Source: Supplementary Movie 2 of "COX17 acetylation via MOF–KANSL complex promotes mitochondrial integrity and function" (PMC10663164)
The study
The authors remove the lysine acetyltransferase MOF, or its partners in the KANSL complex, from primary mouse embryonic fibroblasts (MEFs) and test what these proteins do in mitochondrial structure and energy metabolism. Deletion is induced with 4-hydroxytamoxifen, normally for 4 days, in cells carrying floxed Mof and Cre-ERT2 (iKO); treated floxed cells without Cre are the control (iWT).

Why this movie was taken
It is the Mof iKO half of a pair; Supplementary Movie 1 is the iWT control. Live MEFs were transduced with BacMam reagents at least 16 h before filming: MTS–GFP, which labels mitochondria (green), and NLS–RFP, which labels nuclei; no red is visible in the two frames checked. Spinning-disk confocal, several focal planes taken; single panel. About 57 frames; the printed clock runs from 0000 to 09:20, about 10 min per frame if read as hours:minutes (units not stated). Exactly when filming began relative to tamoxifen is not stated. Scale bar 10 µm.

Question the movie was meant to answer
What do the mitochondria look like in a Mof-knockout cell, and does their shape or arrangement change over time?

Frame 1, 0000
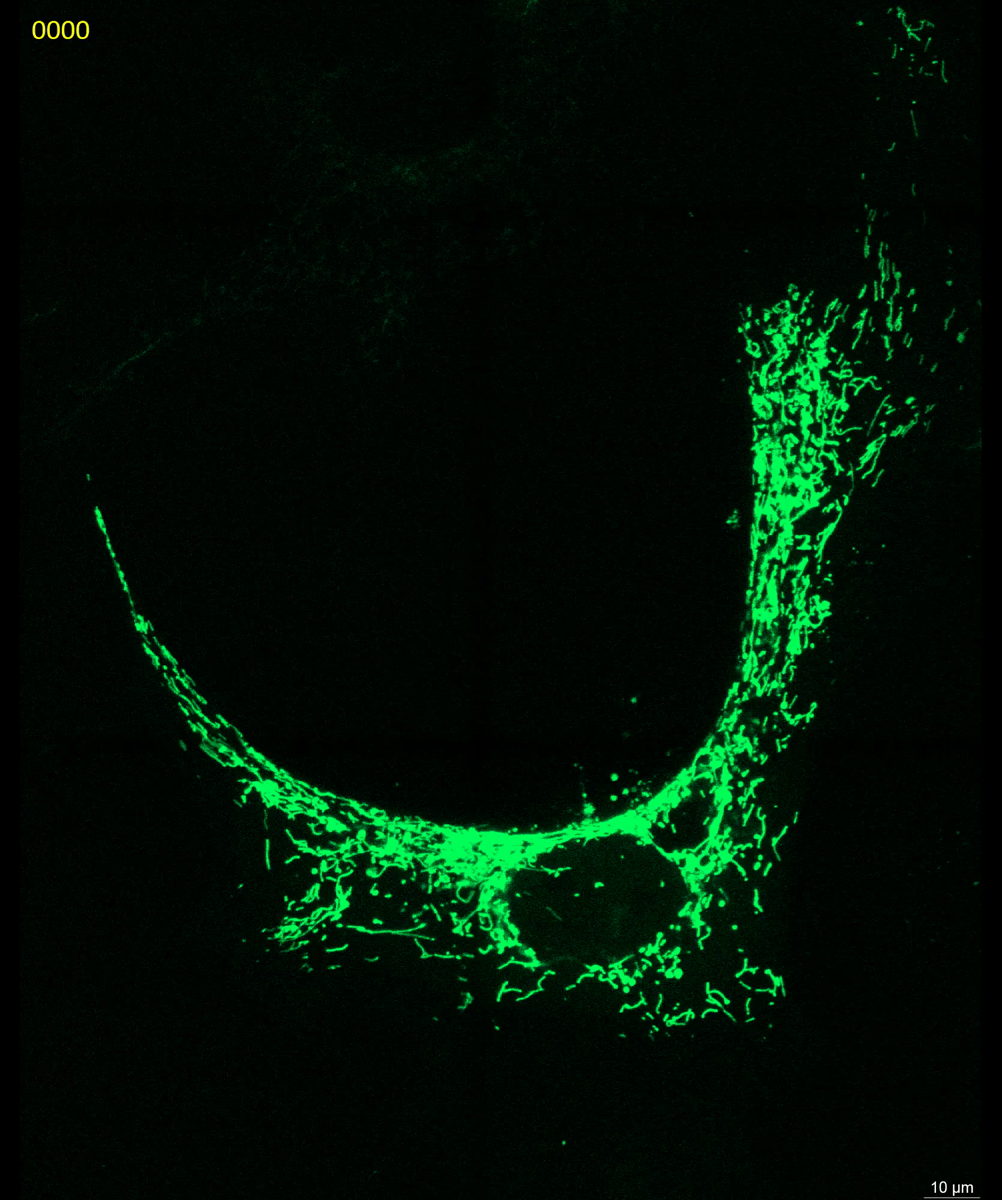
This fibroblast's mitochondria form a dynamic population: fusion joins them into tubules, DRP1-driven fission divides them, and motors carry them mainly along microtubules. MOF acetylates chromatin (H4K16) and, in other work, has also been linked to mitochondria, so the experiment asks how mitochondrial form and arrangement fare when it is lost. MTS–GFP reports matrix position and shape; because its import needs membrane potential, the strong label shows that these organelles have imported protein, but does not measure their respiration now.

The cell is widely spread, with two arms joined by a smooth concave edge, a shape fibroblasts typically take when contractile actin pulls between distant adhesions. Mitochondria pack along that edge and run parallel to it into the thin arm, probably following microtubules. They also surround a large oval void that is almost certainly the nucleus, although NLS–RFP does not confirm it; a smaller void beside it is unidentified.

The population is mixed: tubules in the arms and dense bundle, but many separate short rods, dots and a few ring-like or curled forms in the broad arm and beyond the nucleus. This suggests partial fragmentation, though crowding hides connections, and without the control it cannot be attributed to MOF loss.

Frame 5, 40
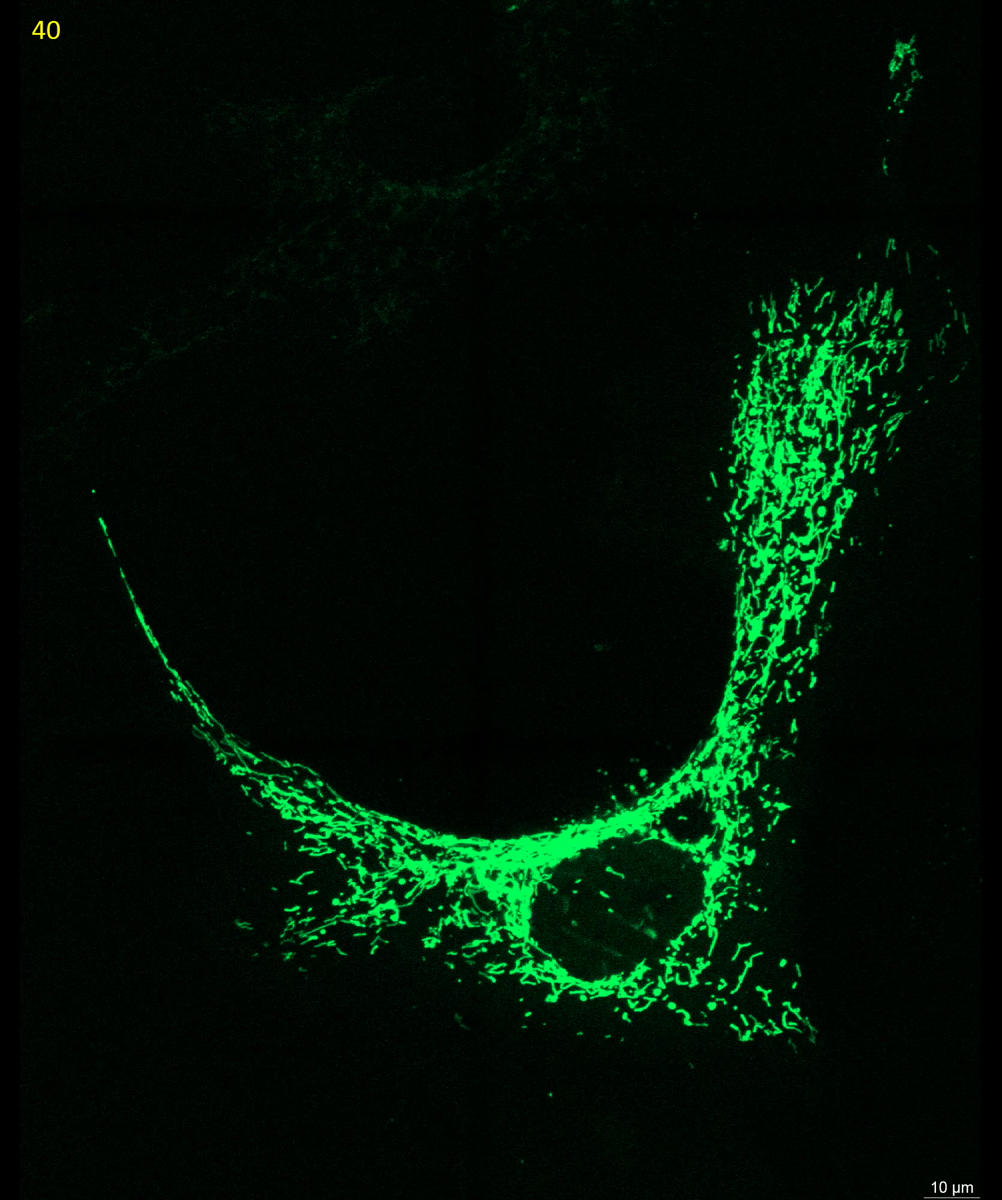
Over these 40 minutes (the clock's steps fit minutes) the cell redistributes its mitochondria while keeping its two-armed shape. In the broad arm the crowded mass loosens into more evenly spaced rods and short tubules lying mostly along the arm's length, probably as motors carry them along microtubules and the cytoplasm around them spreads. Beyond that arm, scattered mitochondria gather into a compact cluster at the far tip, leaving a sparse stretch behind. The process there may be narrowing, but its membrane is unlabelled.

The presumed nucleus shifts a few micrometres toward the broad-arm side and becomes rounder in outline, while mitochondria close into a more continuous rim on its side away from the concave edge. Changing cytoskeletal forces could explain both. The smaller void persists, so it is a lasting structure.

Short and tubular forms still coexist, without progressive fragmentation or perinuclear collapse. Individual fission and fusion events cannot be followed at this interval.

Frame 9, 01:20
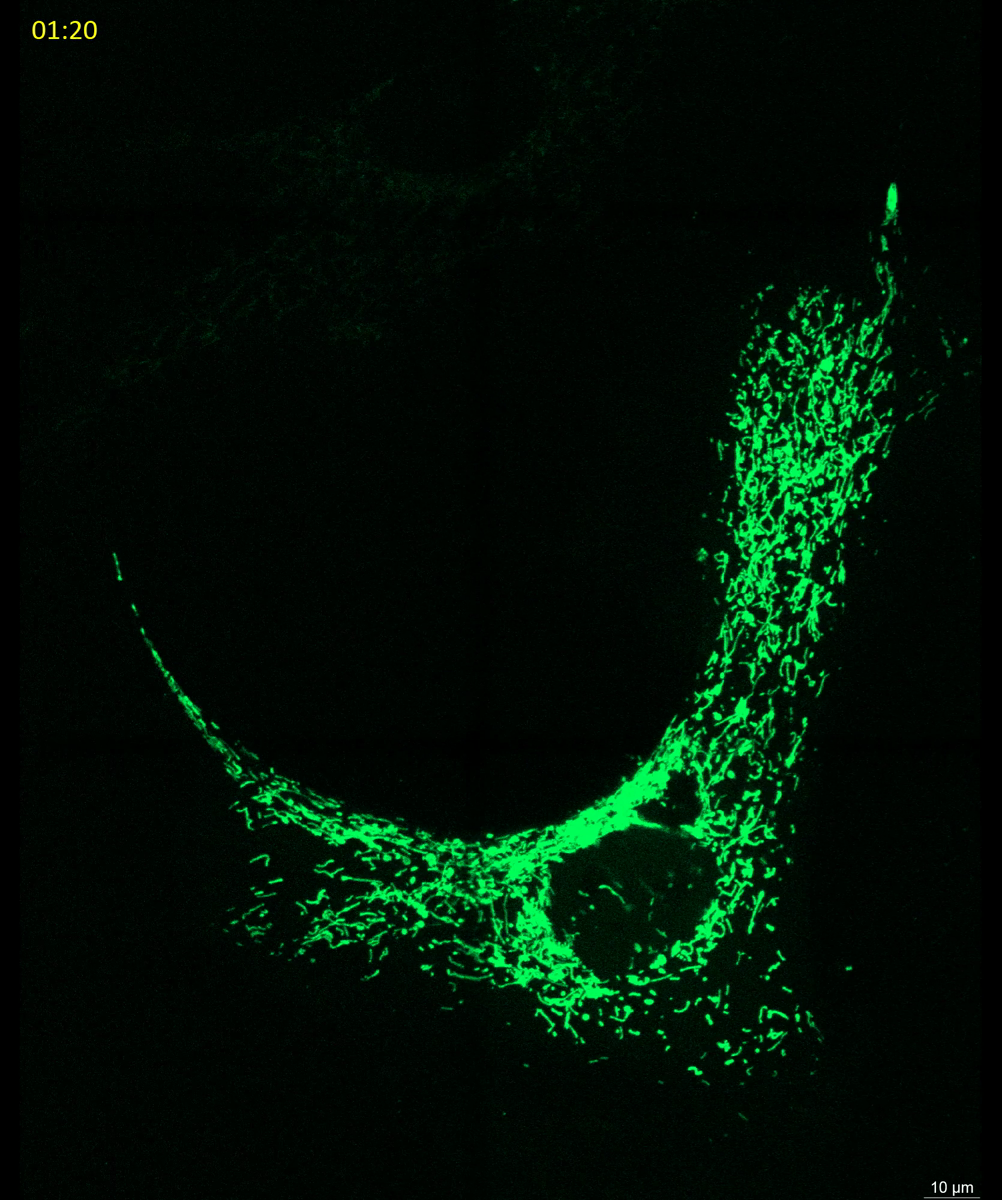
The cell is withdrawing a process: the mitochondrial cluster at the far tip beyond the broad arm moves about 25 µm toward the body, slowly at first and then at almost 1 µm per minute, and compacts into a bright, narrow plug. The membrane is unlabelled, but this pattern fits release of a terminal adhesion, followed by actomyosin recoil that sweeps the organelles back, better than motor transport alone. It supports the narrowing process suspected earlier. The outermost mitochondria of the thin arm also retreat, by roughly 14 µm and more steadily, and become sparser there.

Meanwhile the mitochondria of the broad arm lose some of their lengthwise alignment, and the arm's base widens as its inner margin fills into the concavity, as expected if tension along it eases. Beyond the nucleus, the rim noted earlier loosens: mitochondria heap up on its thin-arm side while short rods and dots disperse outward.

Short forms look more prominent in these spread regions, but spacing alone could reveal them; tubules remain, so increased fission is not established.

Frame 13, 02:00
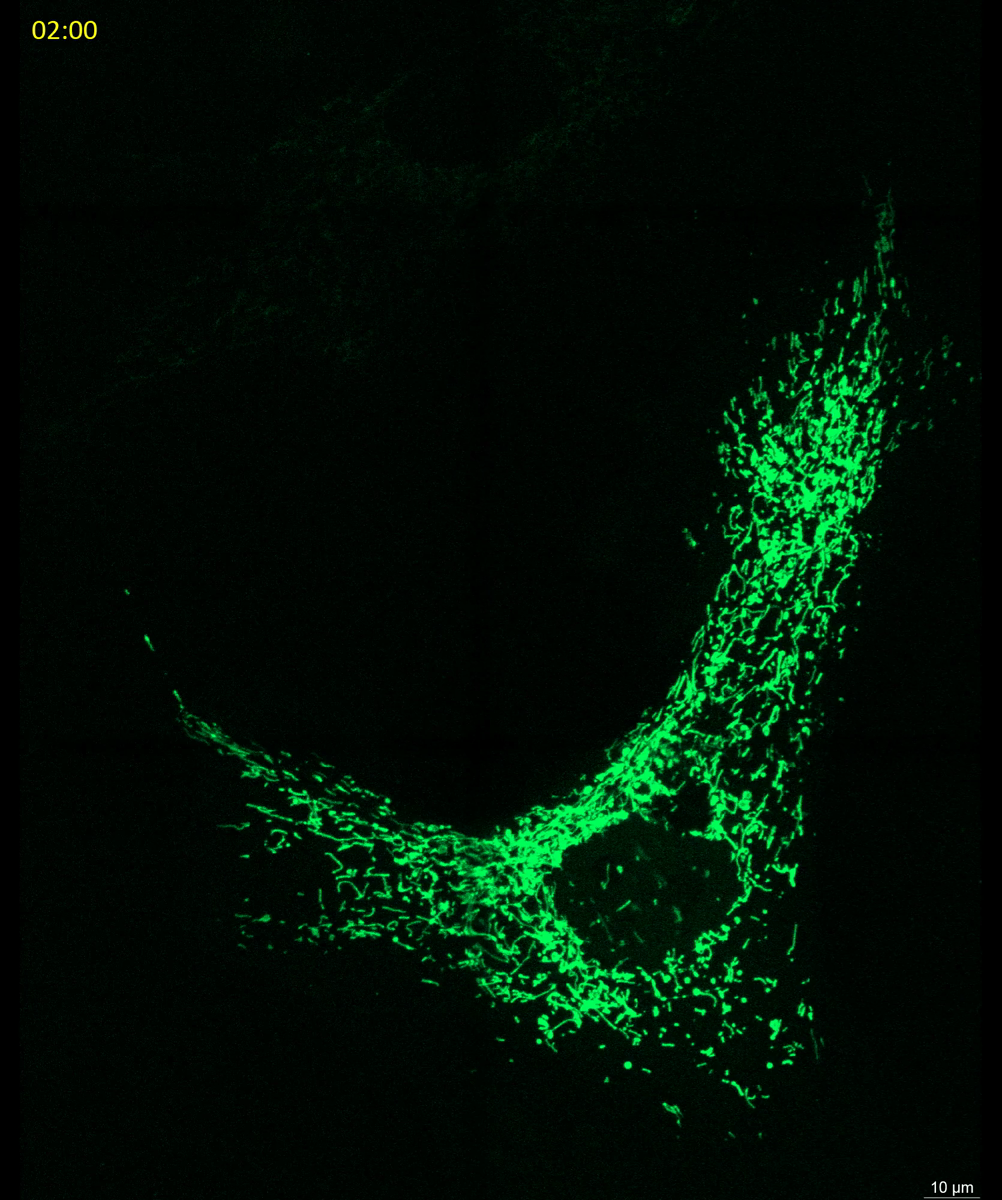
The cell halts the retraction at its far tip and begins to refill that process. The mitochondrial plug slides back several micrometres by 01:30, frays by 01:40, then gives way to fine rods reaching out to about its former position. Mitochondria at the end of the broad arm fan toward them, so its blunt front becomes tapered. The cell has probably re-adhered and re-extended there, with motors and cytoplasmic flow carrying mitochondria outward. The recoil was therefore a local, reversible episode.

In the thin arm, the dense stream keeps retreating toward the body, but a few outermost mitochondria stay almost fixed after 01:40. A thin process probably persists while its supply drains away.

The bundle along the concave edge loosens until single tubules can be distinguished, consistent with falling tension there. The partition between nucleus and smaller void breaks up. A few rounded mitochondria appear beyond the nucleus; local swelling is possible, but tubules remain and fragmentation is not spreading.

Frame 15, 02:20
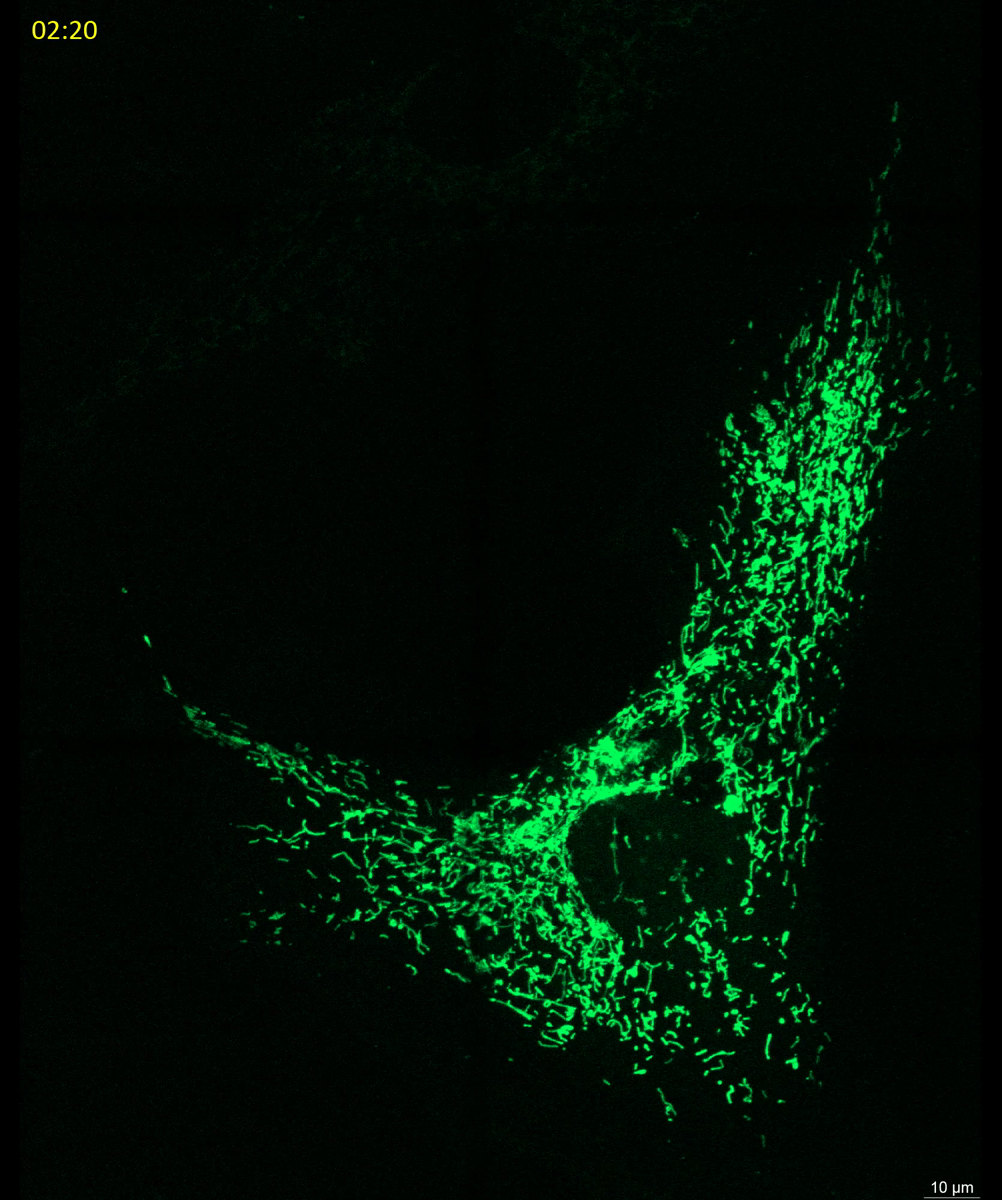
The cell keeps pushing the re-extended process outward: its leading mitochondria advance about 13 µm in 20 minutes, past the position at 02:00, in a thin single file. Behind them, the broad arm's dense mass also shifts tipward and realigns into parallel streams. This fits protrusion restoring tension along the arm, with motors or flow carrying mitochondria along reoriented microtubules. The thin arm's supply, in contrast, has stopped draining; its outermost mitochondria hold position, probably in an anchored process.

The presumed nucleus moves several micrometres toward the concave edge and broad arm, perhaps pulled or pushed by the cytoskeleton. Mitochondria compress into a crescent against its advancing side, while its trailing rim opens into scattered rods. The edge bundle splits from this crescent and frays. Faint tubules crossing the nuclear area probably lie above or beneath it.

Beyond the nucleus, rods and short tubules dominate and rounded forms are fewer, weakening the earlier swelling suggestion. The shape mix shows no clear trend toward fragmentation.

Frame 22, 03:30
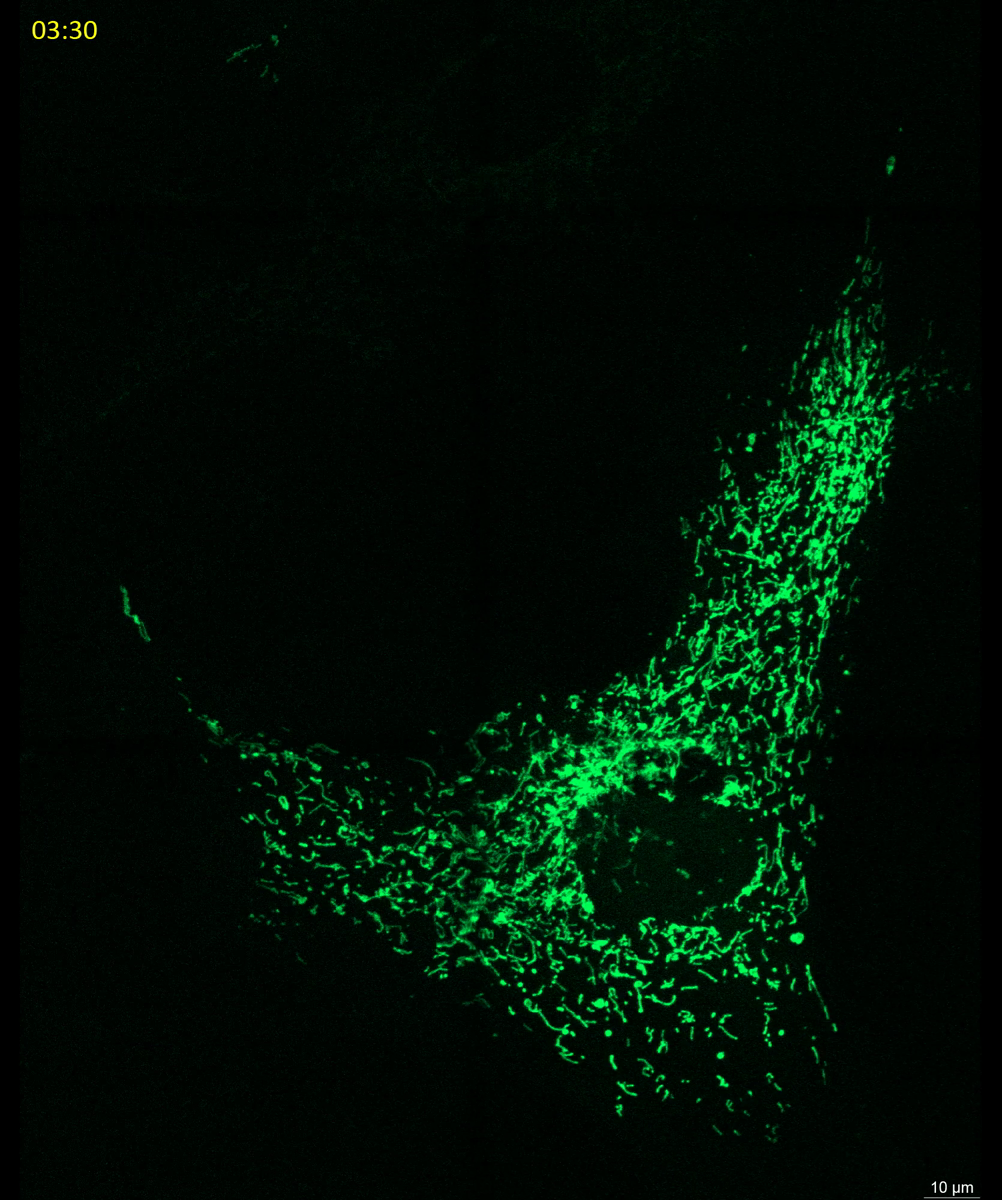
The cell is relaxing and spreading into its concave side. From about 03:00, mitochondria beside the nucleus move out past the former edge, turning a smooth arc into an irregular bulge. This fits loss of the contractile actin cable or its anchorage, probably followed by lamellar spreading, with organelles carried in by motors or flow. It weakens my suggestion that tension was being restored.

The far process loses ground again: its single file gives way to a small, isolated cluster that drops back several micrometres, while the broad arm behind it narrows. In the thin arm, the edge stream disperses into scattered rods. The outermost mitochondria hold position and now form a longer, nearly continuous thread; fusion or end-to-end alignment could explain it.

Mitochondria close the rim on the nucleus's trailing side and stay heaped toward the concave side, perhaps around a microtubule-organising centre. Rods and dots predominate beyond the nucleus, with a few bright rounded forms, but tubules persist elsewhere, so there is no cell-wide fragmentation.

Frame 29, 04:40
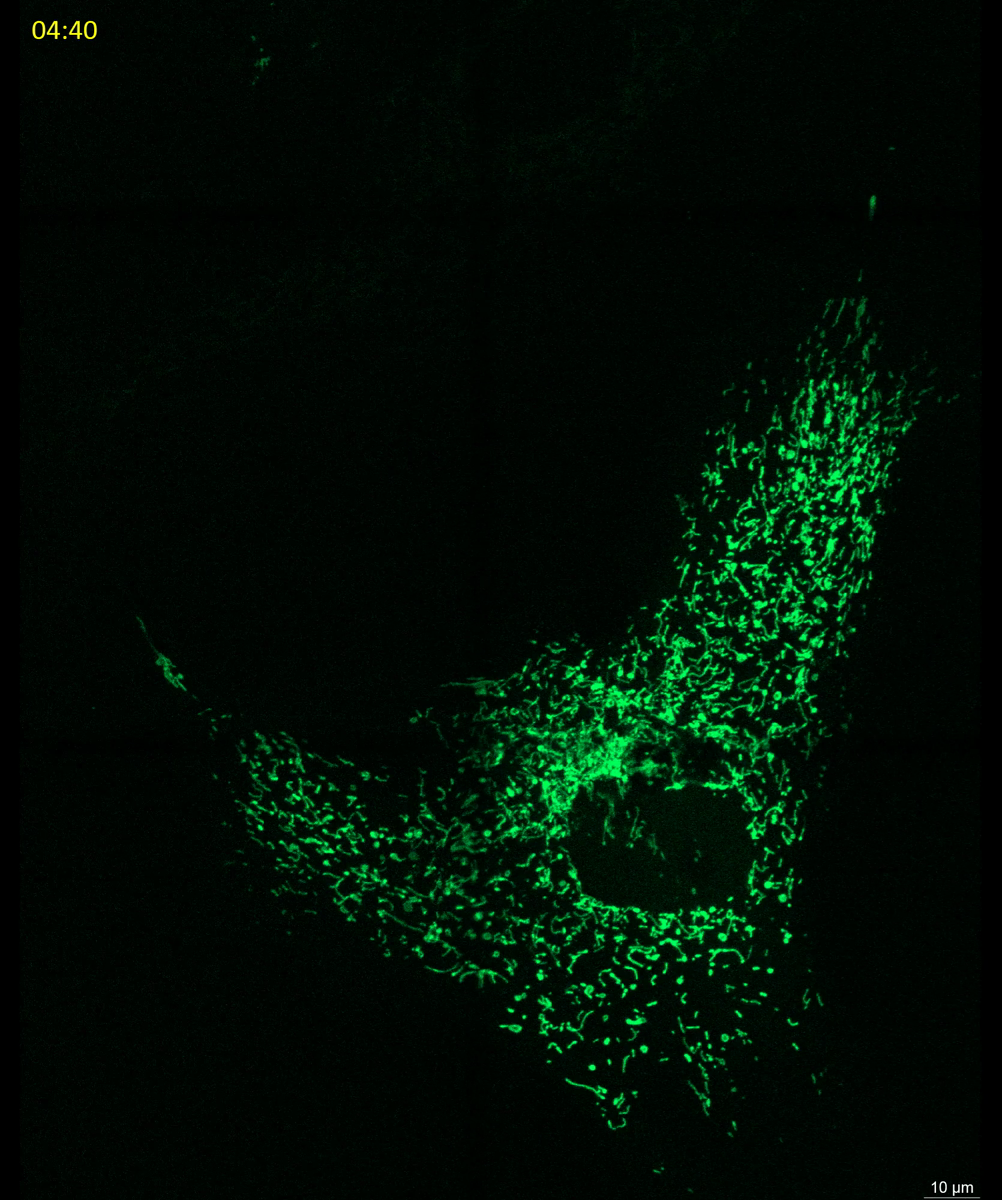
The cell is drawing in both extremities while it keeps spreading into its concave side, so it becomes more compact. The broad arm's leading mitochondria fall back several micrometres, with the isolated far cluster retreating about 8 µm. Behind them the arm shortens and broadens, and its parallel streams open into a looser field. In the thin arm, the outermost thread barely moves until about 04:20, then slides back several micrometres and bunches into a tuft. This delayed onset suggests that its anchorage slipped late, consistent with the anchored process proposed earlier.

Beside the stationary nucleus, scattered mitochondria reach farther out, as expected of a spreading lamella. The dense perinuclear heap persists, and several tubules now converge from it over the nuclear area, probably above or below the nucleus.

Short rods and dots look more prominent in the broad arm and beyond the nucleus, but curved tubules remain. Altered spacing or focus could reveal short forms, so a shift toward fission is possible but unproven.

